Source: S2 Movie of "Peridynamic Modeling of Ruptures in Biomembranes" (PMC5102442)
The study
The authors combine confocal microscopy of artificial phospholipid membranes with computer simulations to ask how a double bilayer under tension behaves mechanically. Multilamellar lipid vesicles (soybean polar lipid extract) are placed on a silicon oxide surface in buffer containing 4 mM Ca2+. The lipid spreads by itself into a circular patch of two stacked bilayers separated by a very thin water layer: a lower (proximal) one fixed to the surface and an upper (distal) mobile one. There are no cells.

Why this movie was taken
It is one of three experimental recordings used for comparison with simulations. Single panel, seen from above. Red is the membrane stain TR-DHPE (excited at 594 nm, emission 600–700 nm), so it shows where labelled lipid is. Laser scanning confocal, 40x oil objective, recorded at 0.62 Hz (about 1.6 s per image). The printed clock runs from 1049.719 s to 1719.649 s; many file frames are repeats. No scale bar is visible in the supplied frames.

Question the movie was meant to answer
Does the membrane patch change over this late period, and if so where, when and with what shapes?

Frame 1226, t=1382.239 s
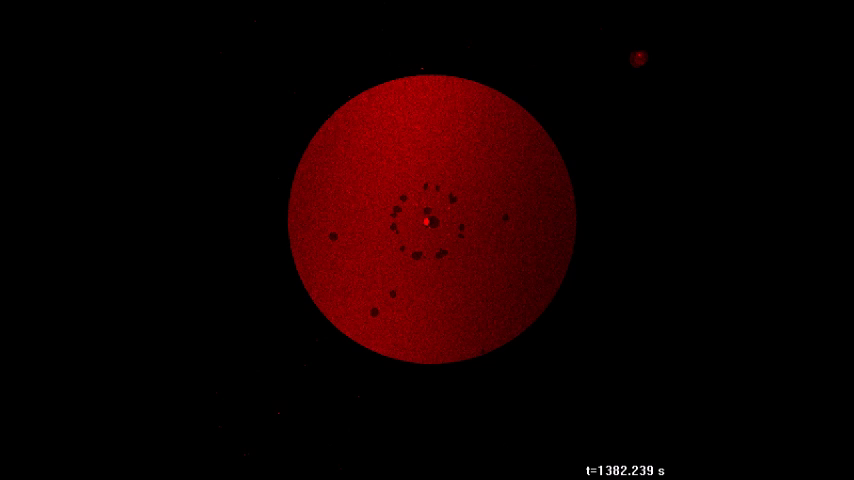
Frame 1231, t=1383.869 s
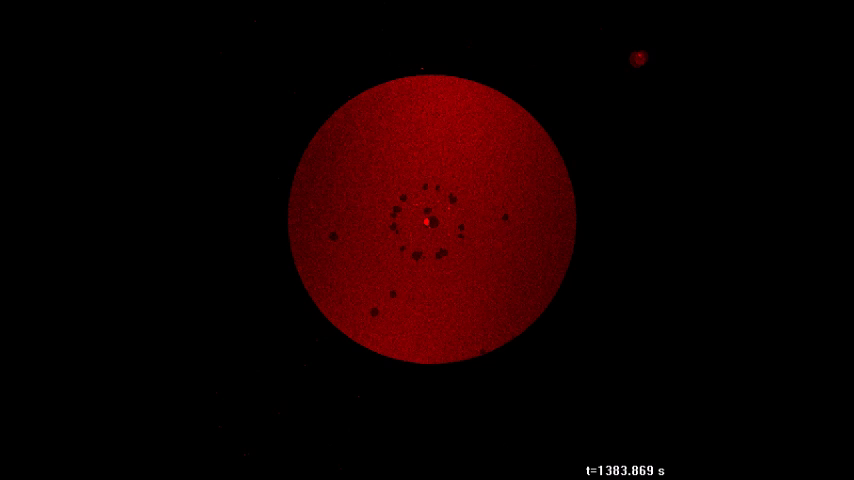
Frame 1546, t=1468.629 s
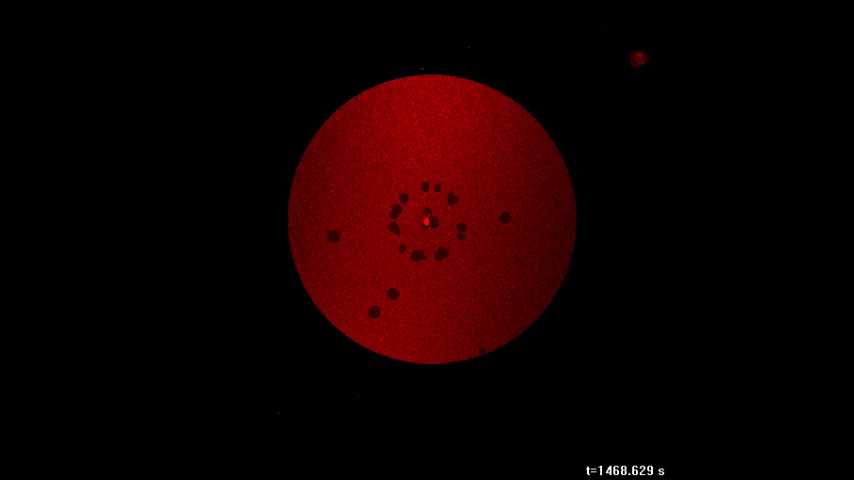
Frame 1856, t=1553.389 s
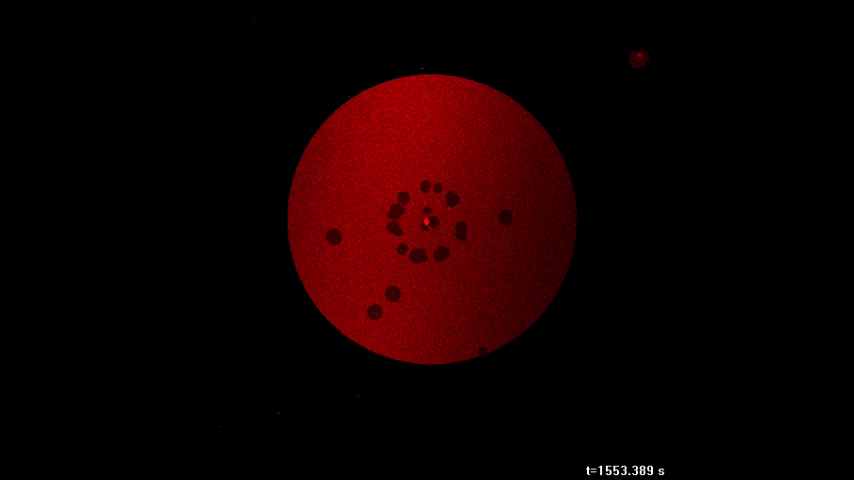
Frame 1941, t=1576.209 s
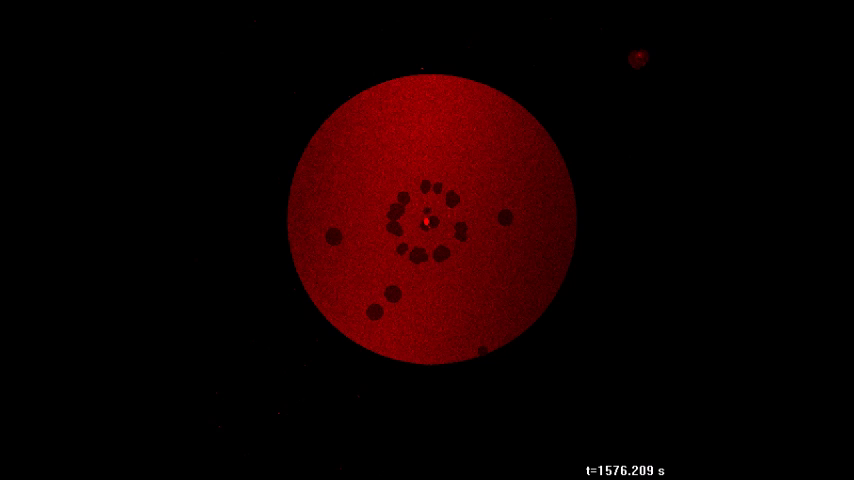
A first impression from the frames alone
A pore reaches the rim without denting it, at a site the sheet may have covered only during this movie. In the frames this pore widens until no distal strip can be resolved between it and the rim, yet the patch outline stays smooth. If the rim advances only by distal membrane rolling under locally, missing distal membrane should stall it there and leave a notch. By rough reading of the contact sheets, the site lies at about the radius of the rim at 1049 s, so it may be freshly covered surface rather than an old weak point of the sheet. Inference: either lipid reaches this rim segment sideways, or the proximal layer can spread without distal membrane above it. The late advance is only about a pixel, so a local stall may be too small to see.

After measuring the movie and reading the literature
A hole reaching the patch edge does not stall it
When the one hole in the upper lipid sheet that reached the patch edge in this film opened through it, the edge there moved about one pixel ahead instead of stalling, as dim as a single sheet; in the sister films such single-sheet edges also keep moving, but they fall behind the double edge while spreading is fast.

First, what could not be shown: the route of the lipid feeding the breached rim was not tracked, and a general claim that single-layer rim is faster came out against the data.

The patch is two stacked bilayers on silica. The paper draws the rim as a fold where the upper (distal) sheet rolls under to become the lower (proximal) one. The first reader asked why a pore touching the rim leaves no dent.

In S2 there is one such pore. It first darkens about 2 px outside the outline of 1049 s, over substrate covered at about 1100 s, and becomes visible at about 1290-1340 s. It is therefore not a substrate-fixed weak point older than the movie. A calcium pin made later, or a defect carried in the sheet, is untested.

There is no notch, but the outline is not smooth either. The strip between pore and rim reaches single-layer brightness by about 1465-1497 s. The rim there runs level until about 1530 s, then moves ahead: 2.48 px by 1685 s against a median of 1.36 px elsewhere. A synthetic smooth rim gives at most +0.08 px. Against it, a pore-free sector near 267-272 deg also runs ahead, as far as the pore sector until 1620 s. The bulge rests on one pore, about one pixel and the last 100 s.

The sister movies were then counted by rim run. Late in S3, 7 of 7 runs that turned from double to single advanced by at least 2 px, as did 13 of 14 runs single throughout, but 0 of 5 runs that stayed double. Before rupture in S1 a dim lobe advanced 6.0 px while the double rim stayed still. In fast phases the order reverses: S3 frames 51-101, double 13.5 px, breached 2.0 px; S1 frames 36-45, double 17.0 px, breached 12.0 px. S1 late also favours double (6.0 against 2.5 px).

So losing the distal sheet does not stall a rim segment in any movie, and the proximal layer can evidently spread without resolved distal cover. That supports one branch of the reader's inference; sideways supply is neither shown nor excluded. The strong premise, that local rolling is required, fails. A weaker form survives: rolling distal membrane can make the double rim faster. That the lead depends on how slow the double rim is remains a post hoc inference.

The paper reports continued spreading after fracture and lipid moving to the edges. Its figures contain the rim pore and dim lobes without comment. Single-layer spreading on silica is, from memory, known. This is a new case of a known kind.

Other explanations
1. Distal rolling at that exact place is required (predicts a stall or notch). Against: 1 of 1 in S2 and 7 of 7 breached runs in S3 late advance; every breached run counted in S1 and S3 moves outward. For a weaker form: breached sectors lag the double rim in the S3 fast phase (2.0 against 13.5 px) and in S1 frames 36-45. So rolling can speed the rim but is not required. Strong form 0.05; weak form 0.6.
2. Edge-finding or compression artefact. Against: the synthetic control gives no outward shift above 0.08 px and black subtraction leaves 0.99 px. The synthetic copies chroma subsampling, not the whole codec. 0.08.
3. Unresolved sub-pixel distal strip still rolling. Cannot be excluded in S2 (pixel about 0.76 um from the Fig 3i bar, rough). The wide dim lobes in S3 speak against it as a general need. 0.15.
4. Random rim irregularity. For: the pore-free sector near 267-272 deg is also ahead, equal to the pore until 1620 s. Against: the pore sector is larger from 1653 s and confined to the pore. 0.1.
5. Old weak point fixed on the substrate. Against: that point was bare until about 1100 s. A weak point carried in the mobile sheet, or a calcium pin made after coverage, remains possible and untested.

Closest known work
Nearest paper opened: PMC5102442 (the source). Same: these pores, tank-tread rim, continued spreading after rupture, lipid migrating to the edges. What is left as new: the measured absence of a stall at one breached rim pore, and the comparison of single and double rim speeds. Seen only as search openings, not opened: PMC8219408 (peptide-made fractal ruptures of an upper leaflet; no spreading rim) and PMC9097520 (edge stability of single patches from vesicles). From memory, not tested: single-bilayer sliding against double-bilayer rolling in self-spreading lipid (Raedler, Strey, Sackmann 1995) and the first report of these ruptures (ref 1 of the source). Ten searches did not find either in the open library; both could contain this behaviour.

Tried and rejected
A threshold set by the bright interior produced a false deep notch at 67-71 deg. Per-angle erf fits failed at a few angles near 225, 236 and 267 deg, so 5-deg averaged half-plateau edges were used. The first version of this report generalised 'single-layer rim is faster' from S2 and S3 late only; S1 and the early S3 frames contradict it and the claim was narrowed. S3 runs were tested with two cut levels: 7 of 7 breached, 0 of 5 or 0 of 4 double; in S1 the run counts change with the cut, but the direction within each interval holds except for the late single count. Runs are neighbouring sectors of one patch, not independent experiments. Area balance: twice the patch area gained since 1350 s is about 0.68 of the pore area opened (2562 against 3728 px at 1710 s); it fits pore lipid feeding the advance but does not show the route.

